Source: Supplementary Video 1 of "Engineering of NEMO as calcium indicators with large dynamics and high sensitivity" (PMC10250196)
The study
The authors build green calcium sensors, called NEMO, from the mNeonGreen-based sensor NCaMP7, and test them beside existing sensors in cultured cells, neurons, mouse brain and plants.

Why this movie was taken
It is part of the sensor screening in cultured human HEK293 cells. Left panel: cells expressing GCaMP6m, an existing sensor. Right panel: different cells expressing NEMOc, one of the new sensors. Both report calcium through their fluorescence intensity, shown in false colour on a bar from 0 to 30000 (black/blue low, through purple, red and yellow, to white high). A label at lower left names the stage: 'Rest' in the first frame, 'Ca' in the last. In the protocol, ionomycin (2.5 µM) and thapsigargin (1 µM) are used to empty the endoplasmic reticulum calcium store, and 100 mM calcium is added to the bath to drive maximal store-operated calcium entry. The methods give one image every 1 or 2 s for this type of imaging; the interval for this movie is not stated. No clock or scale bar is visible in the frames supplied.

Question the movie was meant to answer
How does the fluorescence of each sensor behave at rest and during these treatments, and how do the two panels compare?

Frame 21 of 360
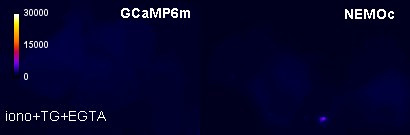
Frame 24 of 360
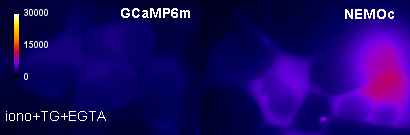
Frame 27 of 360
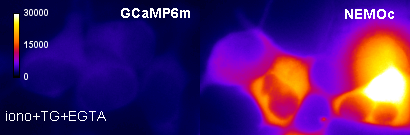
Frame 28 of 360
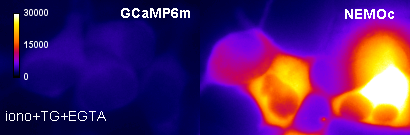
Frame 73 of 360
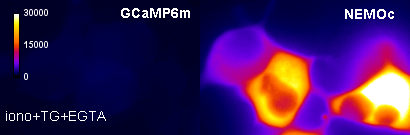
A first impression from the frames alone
The calcium-responsive speck switches on at once but switches off about 90 frames late, which argues against a compartment freely open to the bath. In the frames, the speck is bright at rest while the cells are dim. It stays bright after the label names EGTA (frame 21), dims mostly between about frames 113 and 144, and is bright again by frame 244 (in one frame at 241, per the notes). The notes read it as a leaky fragment filled by bath calcium. Sensor freely exposed to the bath should lose calcium soon after EGTA arrives, just as it gains calcium at once later. It instead dims while the neighbouring cells dim, and lies close to the brightest cell's process. Inference: it may be a sealed or semi-sealed vesicle, bleb or process tip that holds calcium under EGTA and becomes permeable later (ionomycin, membrane failure). Gradual calcium removal from the bath, or a focus change near frame 221, could also contribute.

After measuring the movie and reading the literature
A calcium-sensitive speck goes dark late
One tiny bright particle between the cells stayed lit for about 95 frames after the calcium-removing solution was announced, dimmed within about 20 frames and relit in one frame when calcium returned, but the movie cannot tell whether the particle leaked calcium slowly or calcium left the bath late.

The test that would settle the explanation, timing when free calcium fell in the bath, cannot be run on this movie. What follows rests on one particle, one loss and one return.

A speck between the NEMOc cells is bright at rest while the cells are dim. It stays at full brightness well after the label announces ionomycin, thapsigargin and EGTA at frame 21. Its main lobe averages 5,777 above background at rest and 5,914 in frames 60-112, half-falls at 122.5, reaches about 1,570 by 134-145, and jumps to about 4,800 in the single frame 241, when the label changes to calcium. Width is constant through the fall, so it did not go out of focus. The neighbouring process falls 2.4-fold during the plateau, so the plateau is not borrowed light. Lamp-like flicker of about 10% accounts for the ripple. A second small speck shows no response at 241. The delayed dimming is therefore real, relative to the label.

The first reader concluded that the speck is not freely open to the bath. That is possible but not shown. NEMOc is a steep, high-affinity sensor. A fragment leaking calcium slowly would look unchanged until free calcium neared 1 uM and then darken quickly; a time constant of 16-20 frames fits. Facing 100 mM calcium, the same fragment would refill at once. So fast on and slow off need no membrane that opens later. I give this slow-exchange reading about 50%.

Two measurements count against it. All cell regions decline faster after about frames 113-117, and 6 of 8 place their best break at 113-114, just as the speck begins to fall; smooth curvature explains this about as well. A shared bath change then, at about 35%, is the main rival. The paper's legend describes EGTA solution after store depletion, and the movie label does not separate the steps. Second, I had hoped that a dimmer lobe of the same speck would time the bath. Its elongation is lost by about frame 104 and returns at 241, and an inserted copy would have been detected. Yet the total light is nearly unchanged at 108-112, so the lobes may have merged or rotated instead.

The source paper's figures for this experiment show cell traces and skip the EGTA period; the passages read do not mention the speck. The nearest opened papers concern calcium in blebs and ionomycin-released microparticles; neither reports this time course. The identity of the speck, its membrane and its leak are untested. The finding is a modest caution that debris can hold or report calcium differently from cells, and it is limited to this particle.

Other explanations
1. Bath calcium fell late (about 35%). For: main-lobe fall (onset about 112-116) coincides with steeper decline in the cells; the Fig. 1 legend describes store depletion and then EGTA solution, while the movie label merges them. Against: the cells were already falling from about frame 45; the break is mild, similar steepening recurs near 140-152, and smooth curvature explains it about as well.
2. Unstirred cleft between cells holding calcium outside any membrane (about 8%). For: position between cells. Not tested.
3. Attached to the neighbouring process (about 4%). Against: bright when the process is dim, flat while it falls 2.4-fold, back at 241 before the process has risen much.
4. Focus, glare or display artefact (about 3%). Against: constant width, no saturation, about 90% recovery. 
For the tail alone, rotation in depth or merging with the main lobe is at least as likely as early calcium loss: its axis turns from about 150 to 171 degrees by frame 24 and total light is nearly conserved.

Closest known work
Nearest opened: PMC7817837 (passages): GCaMP6s shows higher calcium in expanding blebs than in the cell body. Same: a small compartment with calcium different from the cell. Differs: living, attached blebs; no delayed loss under EGTA in the passages read.
PMC3918691 (passages): ionomycin releases microparticles from lymphoma cells, inhibited by EGTA. Same: ionophore and small fragments. Differs: no calcium sensor in particles; our speck exists before ionomycin.
PMC10250196 (source, passages and figures): same sensor and drugs, cell signals only.
PMC9023195 (abstract only): migrasomes can rupture after release; no calcium readout there.
Nine searches found no sensor-filled fragment with fast on and delayed off. What is left as new is one particle's time course.

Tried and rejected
Median-filter background: false early decline of the speck, replaced by a curved-background fit. Free two-lobe fits: failed from frame 26 under glare. Fixed-shape tail fit: suggested loss by frame 80, but false directions reach about 2,000 until about frame 70, and the shape test is clean only from about frame 104. Tail as a bath timer: downgraded because total light is nearly conserved. My earlier statement that the cells show no break near 116: withdrawn. Automatic tracking of small specks: jumped between features; one was followed by hand instead.

